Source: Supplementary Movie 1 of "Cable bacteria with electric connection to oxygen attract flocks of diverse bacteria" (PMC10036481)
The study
The authors watch living cable bacteria, centimetre-long filamentous bacteria that conduct electrons along their length and couple sulfide oxidation in anoxic sediment to oxygen reduction elsewhere. They use a freshwater sediment enrichment with one cable bacterium species, Candidatus Electronema aureum GS, plus many other native sediment bacteria. Sediment sits in a central trench of a glass slide chamber; oxygen diffuses in from the coverslip edge, and filaments stretch out between the two.

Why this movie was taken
It is part of the basic microscopic description of the anoxic part of the zone between sediment and oxygen. One field, label-free, no experimental manipulation described. The long filament across the centre is the cable bacterium; the small separate bodies include other bacterial cells. The methods give phase contrast for 400x videos. Magnification 400x, 200 frames, 17.6 s in total (about 88 ms per frame); no scale bar or clock in the frames shown. The median value of each pixel was subtracted from all frames, to remove non-moving parts of the view.

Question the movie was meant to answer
How are other bacteria distributed around a cable bacterium filament, and how do they move relative to it?

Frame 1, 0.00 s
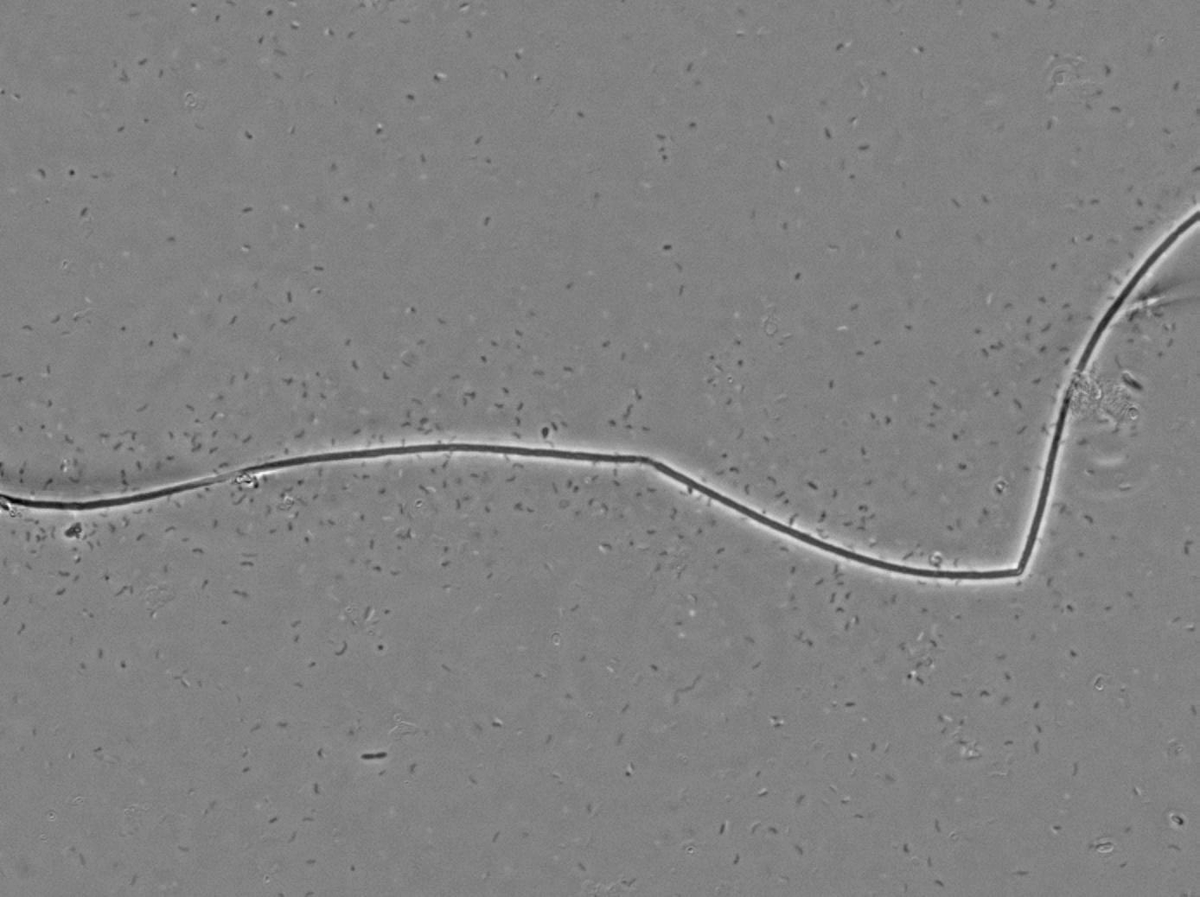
A cable bacterium spans this anoxic zone as one long chain of cells. From other work, conductive fibres in its shared cell envelope carry electrons from sulfide-oxidising cells in the sediment to cells that reduce oxygen near the coverslip edge. That leaves this stretch with an electrical link to oxygen that its surroundings lack. The many small bodies are mostly short rods and curved cells, probably several sediment species. The movie asks whether these bacteria associate with the filament, and whether they hold on to it or swim around it.

The bacteria are already unevenly distributed: they crowd in a loose halo on both sides of the filament, several times denser than in the distant water. Close to the filament the crowd is about equally dense along its whole length, though it spreads somewhat wider beside the flatter stretch; it thins to background within roughly twenty small-cell lengths. Most cells are separated from the surface by open water, so this does not look like an attached biofilm. Other work describes such flocks of diverse, mostly small curved swimmers around this species, drawn by chemotaxis and not clearly attaching (PMC9998039). Their attractant might be a nutrient or a dissolved electron carrier that the filament can oxidise, but that is a guess, and one frame cannot exclude passive gathering. The filament is continuous through its sharp bends.

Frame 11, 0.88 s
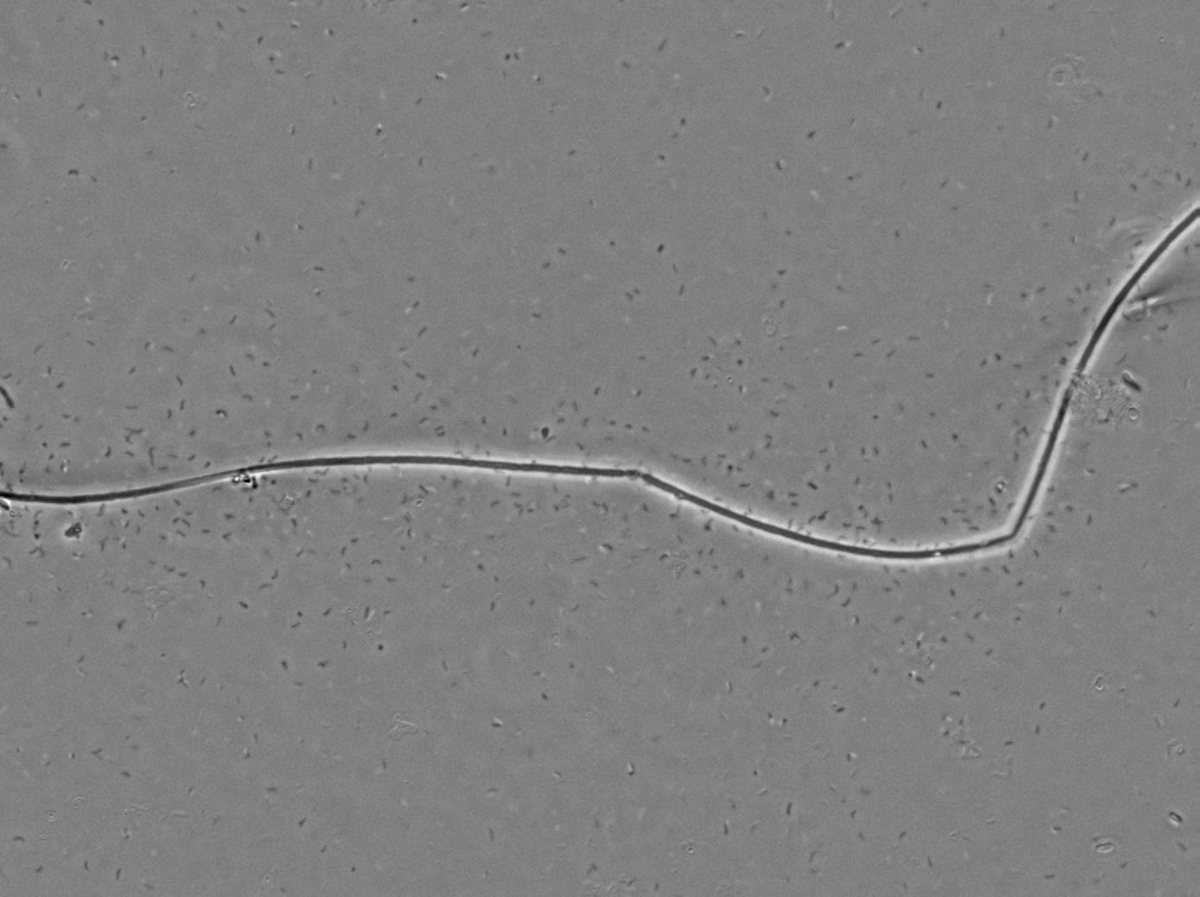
The cable bacterium is actively changing shape by bending: over less than a second its sharper bend opens and shifts steadily sideways, while the shallower bend moves the opposite way. The shallower bend hardly slips along the filament, so at first this is mostly flexing, but by 0.88 s about 3% of the visible length has gone, most of it from beyond the sharper bend. The chain is therefore already being drawn out of view on the steep side. Debris stays in place and slower cells in the distant water show no shared drift, which argues against bulk flow. Gliding segments that push or pull against anchored stretches could cause the motion, as could release of stored bending. That the debris is visible at all shows that median subtraction leaves some static objects behind; the motion itself is the evidence.

The small bacteria change positions between frames, yet their halo persists. It therefore looks like a population of mobile cells, not an attached coat, as expected if they swim and keep turning back, although individual tracks are not resolved here. A larger rod swims roughly 20 body lengths and passes the filament without stopping, and a large curved cell apparently crosses near the steep stretch, drifting out of focus. Not every swimmer is retained.

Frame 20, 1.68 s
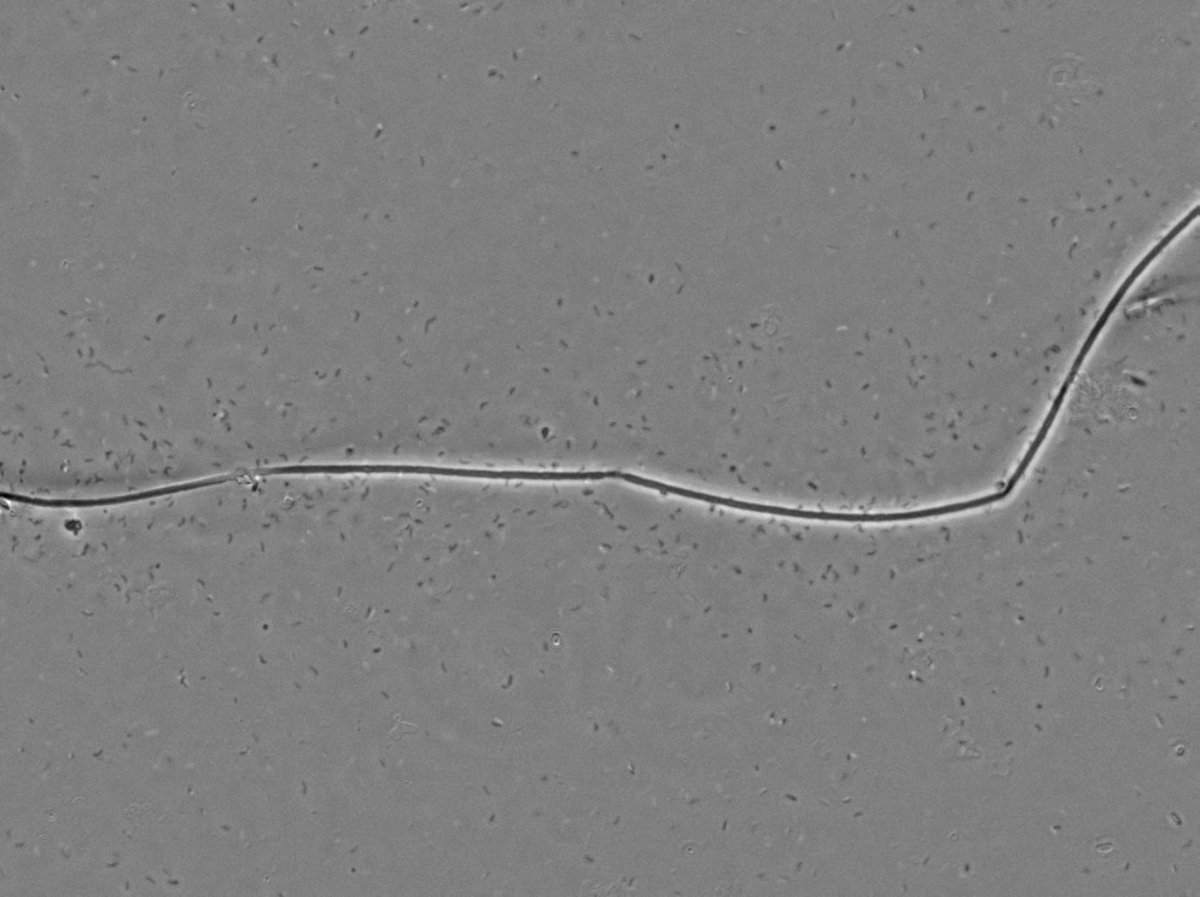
The cable bacterium is being pulled straighter. Both bends keep opening, the sag between them flattens, and the sharper bend moves up to a particle on its inner side that had stayed still. The two bends keep nearly the same spacing along the filament, so they behave like fixed kinks in the cell chain. Less filament now lies beyond each of them, and more has gone from the steep side, so the chain is sliding out of view at both ends. At its fastest, around 0.9 to 1.4 s, the visible filament shortens by more than ten of its own widths per second. If it is about 1 µm wide, as other work reports for this strain (PMC11976967), that is quick compared with the 0.5 to 1 µm per second of a gliding cyanobacterium (PMC12286601). Distant gliding could take up the slack, but elastic recoil of a bent filament, or tilt out of the focal plane, may contribute.

The small bacteria are not carried along as a coat, since some cells now occupy water the filament has just left. Their numbers already shift with the filament, however: the water it moves away from thins out, the water it approaches fills, and stretches that stay put keep their crowd.

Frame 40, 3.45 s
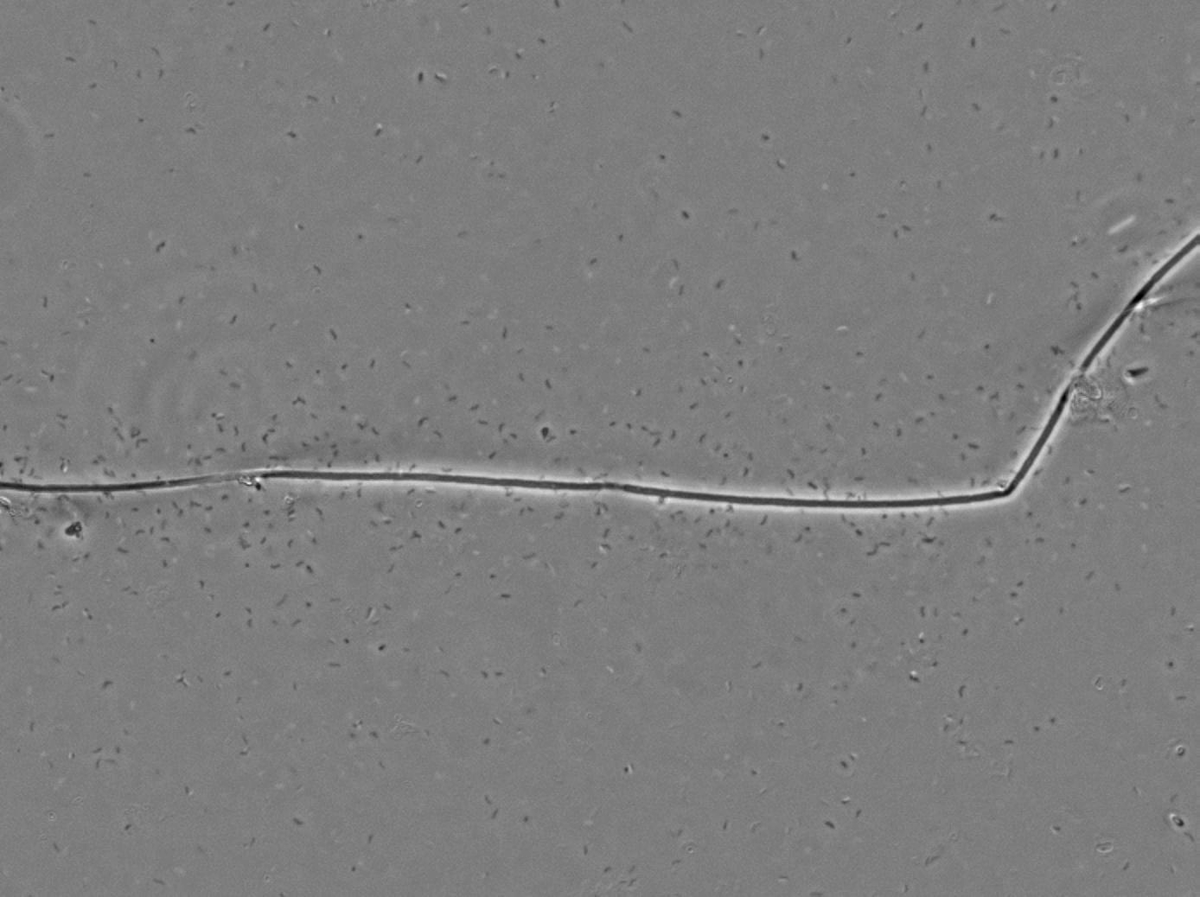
The cable bacterium is being pulled taut around obstacles. Its sharper bend stays beside the particle it reached earlier while the sags along the flatter stretch and up to the bend flatten, so the particle probably acts as a peg. Beyond it, the steep stretch swings inward until it meets two pieces of debris, and a slight angle with a break in contrast appears at the nearer one; it is probably held or tilted out of focus there. Most of this swing comes in the first second, then slows, as expected when slack runs out. The tension probably comes from segments outside the view, by gliding or by elastic recoil.

The shallower bend has almost vanished, so the cell chain can straighten at that site under load.

The small bacteria keep redistributing, yet still crowd both sides, many separated from the filament by water. A large rod appears near the upper steep stretch; repeated sightings may be one swimmer turning nearby, but its identity is uncertain.

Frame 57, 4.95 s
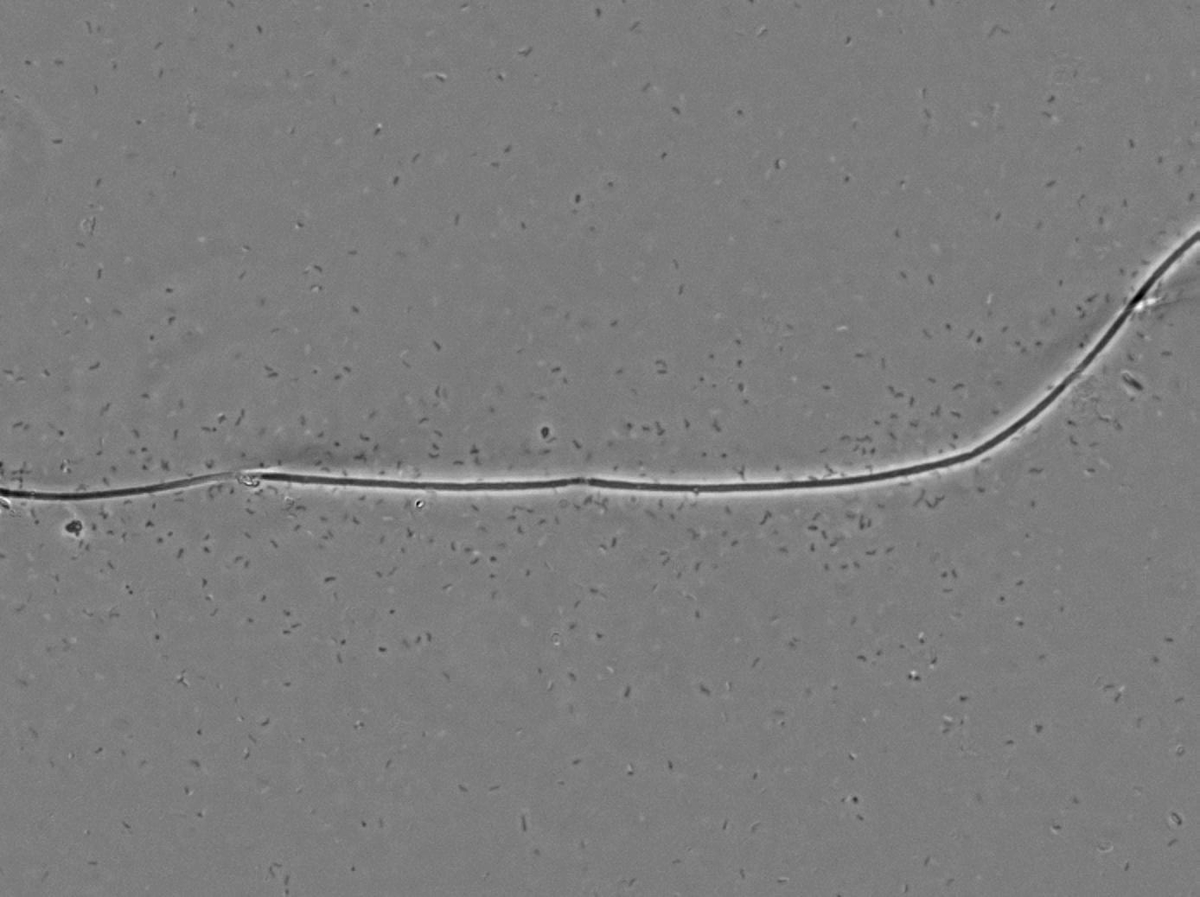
The cable bacterium slips free of the particle at its sharper bend and straightens, which supports the idea that the particle acted as a peg. First the shallower bend sharpens again while the sharper one stays near the particle. From about 4 s the sharper bend swings off and opens into a smooth curve with only a faint angle left, slowing by the end.

Both bends slide away from the steep stretch by similar amounts, keeping their spacing, while the length beyond the sharper bend hardly changes. The chain therefore probably leaves view mainly at the end opposite the steep stretch. The kink has re-formed at its old distance from the sharper bend, so it is probably a persistent flexible or pre-bent site that flattens under load. Its brief sharpening suggests local compression, so gliding cells may push within view as well as pull from outside.

The small bacteria move with the filament as a crowd, although each cell reshuffles freely. Water the filament abandons in this interval loses about half its cells, water it swings toward gains about twice as many, and stretches that stay put change little. Below the bend's first position, where the crowd was dense when the movie began, about a tenth of it remains. The halo therefore follows the filament, as expected of cells that keep steering back to it.

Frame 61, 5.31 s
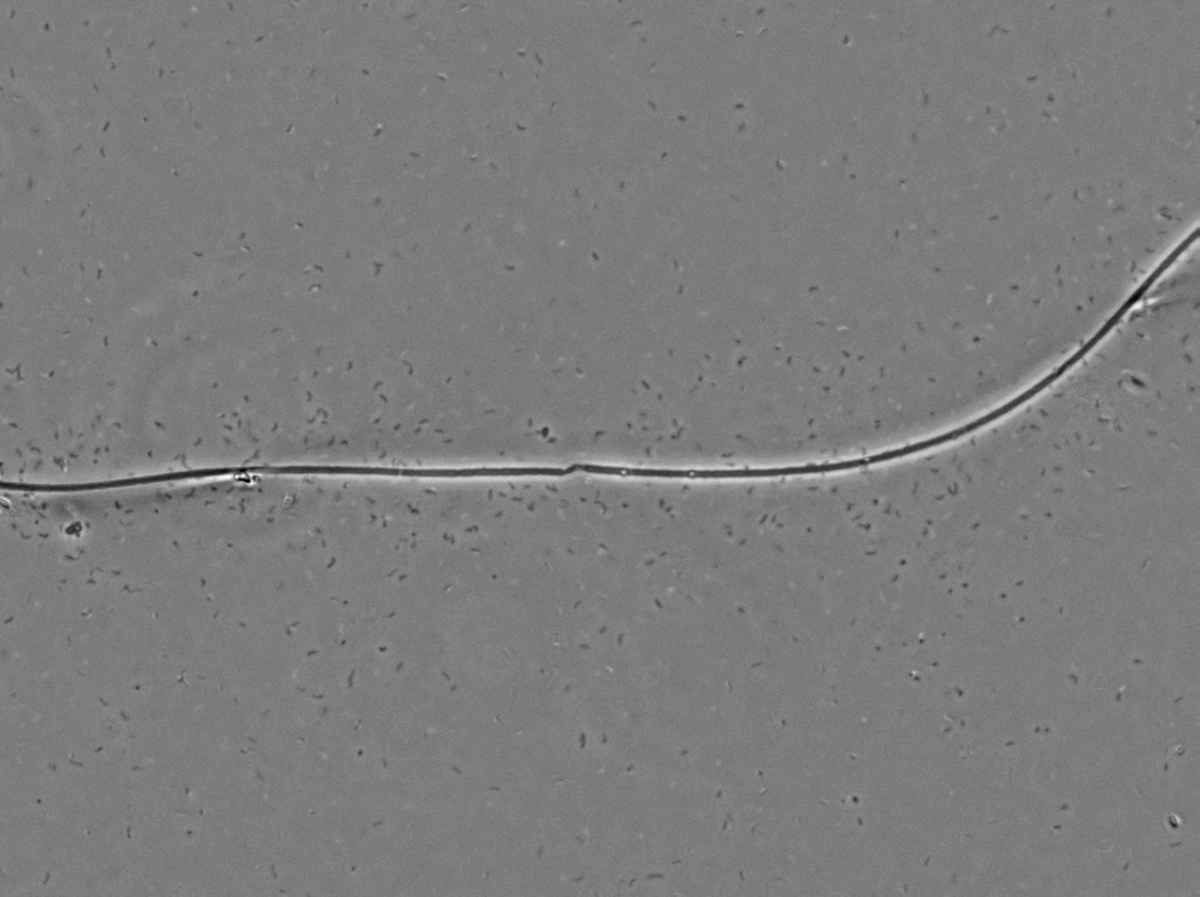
The cable bacterium continues to relax into a smoother line. The last trace of its sharper bend is nearly gone, and the middle moves sideways fairly steadily. Along the flatter stretch, the part beside a fixed piece of debris also levels and returns to even contrast, probably because a tilted segment has come back into focus.

The mid-filament kink behaves differently: it sharpens into a short sideways step while both neighbouring stretches become straighter. Simple pulling should flatten it, so uniform tension cannot be the whole explanation. Local compression from opposed gliding, or the filament rotating so that a bent cell junction is seen from another side, would fit; these frames cannot separate them. The chain does not break here.

The small bacteria are rearranged within a fraction of a second yet still flank both sides. The filament has moved too little to show whether they follow it; bright specks on it could be attached or merely crossing cells.

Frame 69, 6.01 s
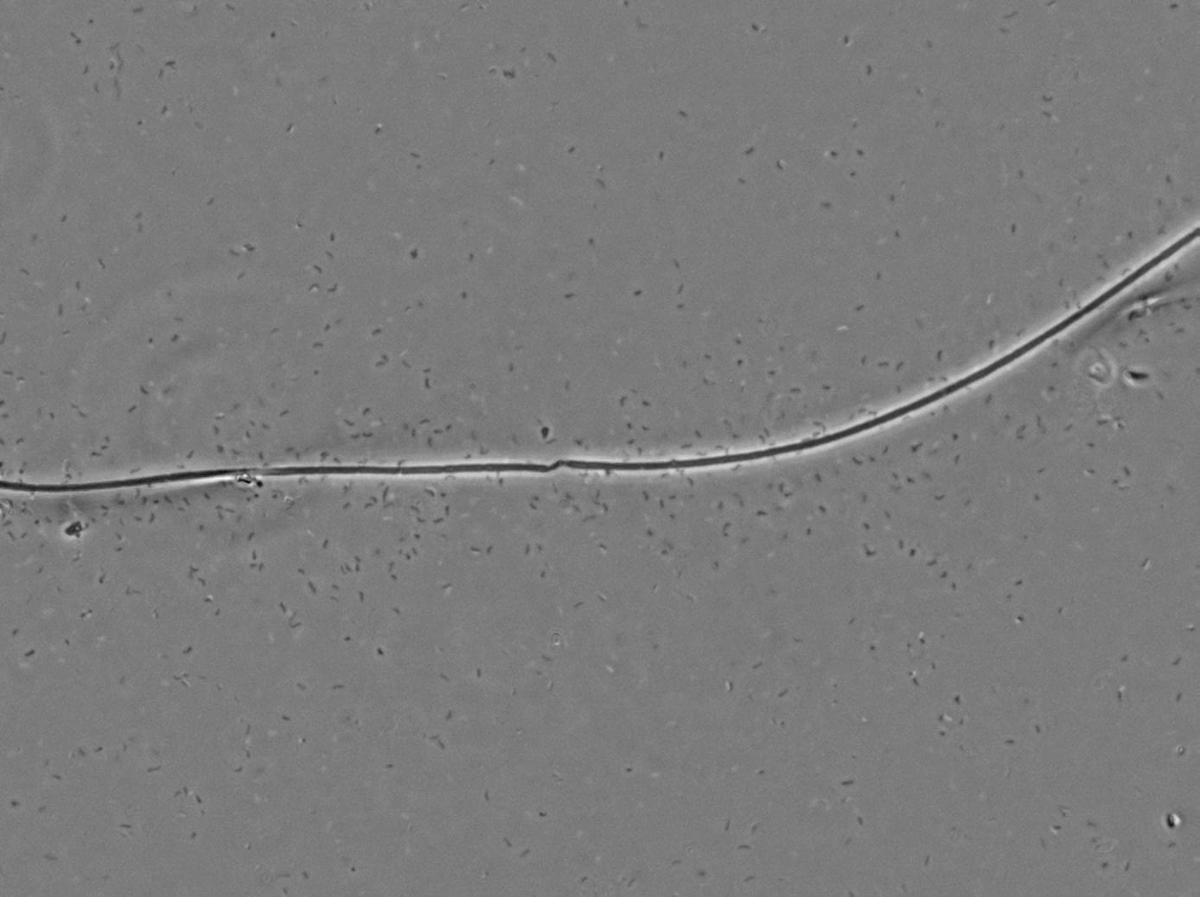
The cable bacterium lifts off the debris on its steep stretch. That stretch first stays beside the debris, then clearly separates from it by about 5.9 s and straightens, so the broad bend opens. Meanwhile the mid-filament kink slides away from the bend, mostly after 5.6 s, while the length between kink and steep end stays about the same. The slack therefore leaves toward the flatter stretch, probably drawn by gliding cells outside the view. Because the kink moves along with the chain and survives this straightening, it is more likely a structural bend or altered cell junction than one held by local compression, as I suggested earlier.

The small bacteria keep reshuffling on both sides and some still occupy water just vacated by the filament, so they are not carried as an attached coat. Yet that water loses about a quarter of its cells in 0.7 s, and the water ahead of the filament gains by a similar or larger proportion, so the halo keeps pace with it. A much larger cell enters beside the steep stretch, apparently passing a slower large rod before blurring out of focus.

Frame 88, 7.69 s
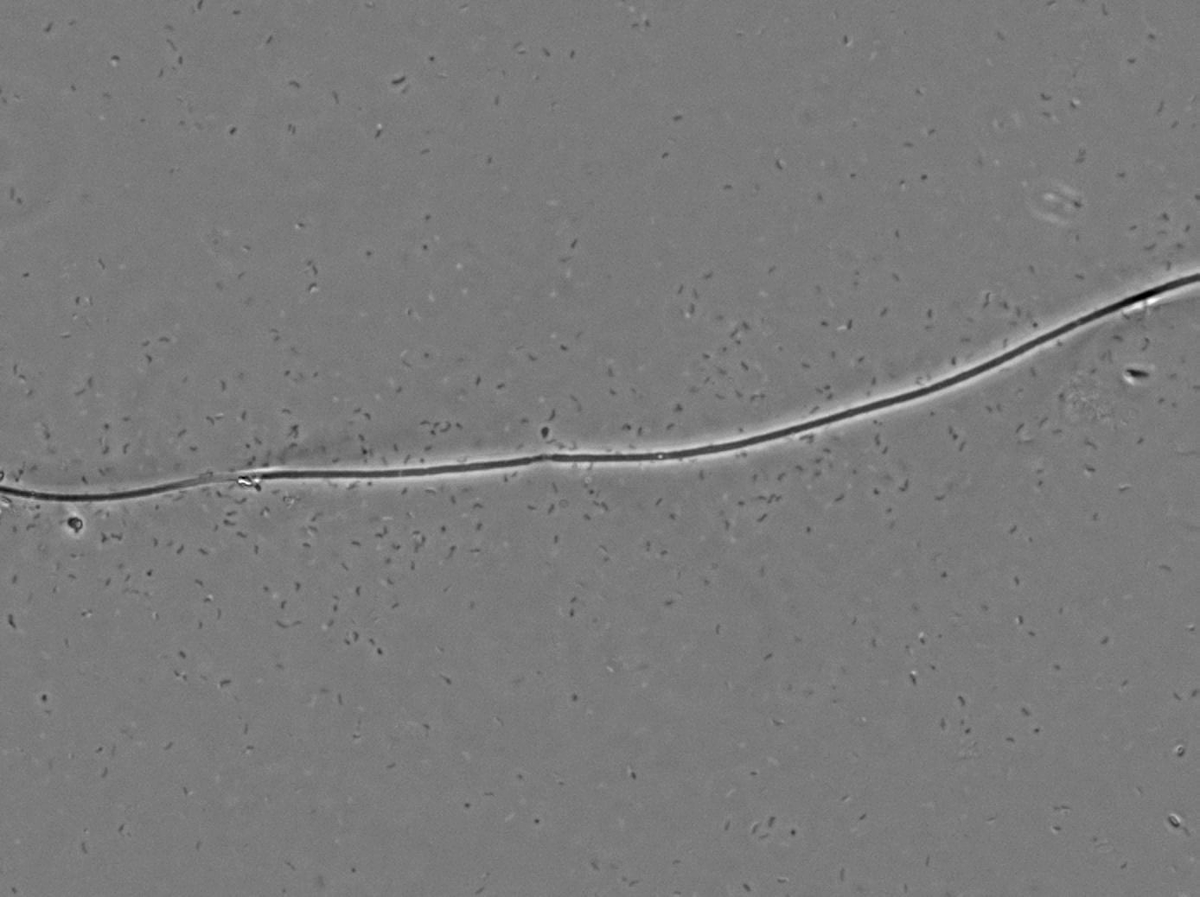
The cable bacterium is running out of slack. It goes on straightening, but ever more slowly: the kink's lengthwise slide fades out by about 7.1 s, little more filament leaves view, and the broad early curve gives way to shallow waves, so the pull has probably weakened. The steep stretch swings back and by about 7.4 s lies against the debris it had left. At the opposite end the chain sags and fades beside fixed debris, probably tilting out of focus. The mid-filament kink flattens by 6.9 s. Meanwhile a second angle appears farther along, persists at 7.16 s, then smooths out; it lies at the same distance from the kink as the old sharper bend did, so it is probably that site recurring. Local compression, or rotation of a bent chain, could explain this.

A large rod apparently crosses the filament at about 6.3 s, slows, turns and swims away along the other side, moving in and out of focus. Another stays in place but pivots, as if tethered. The small bacteria still flank both sides, reshuffling freely, with no attached coat evident.

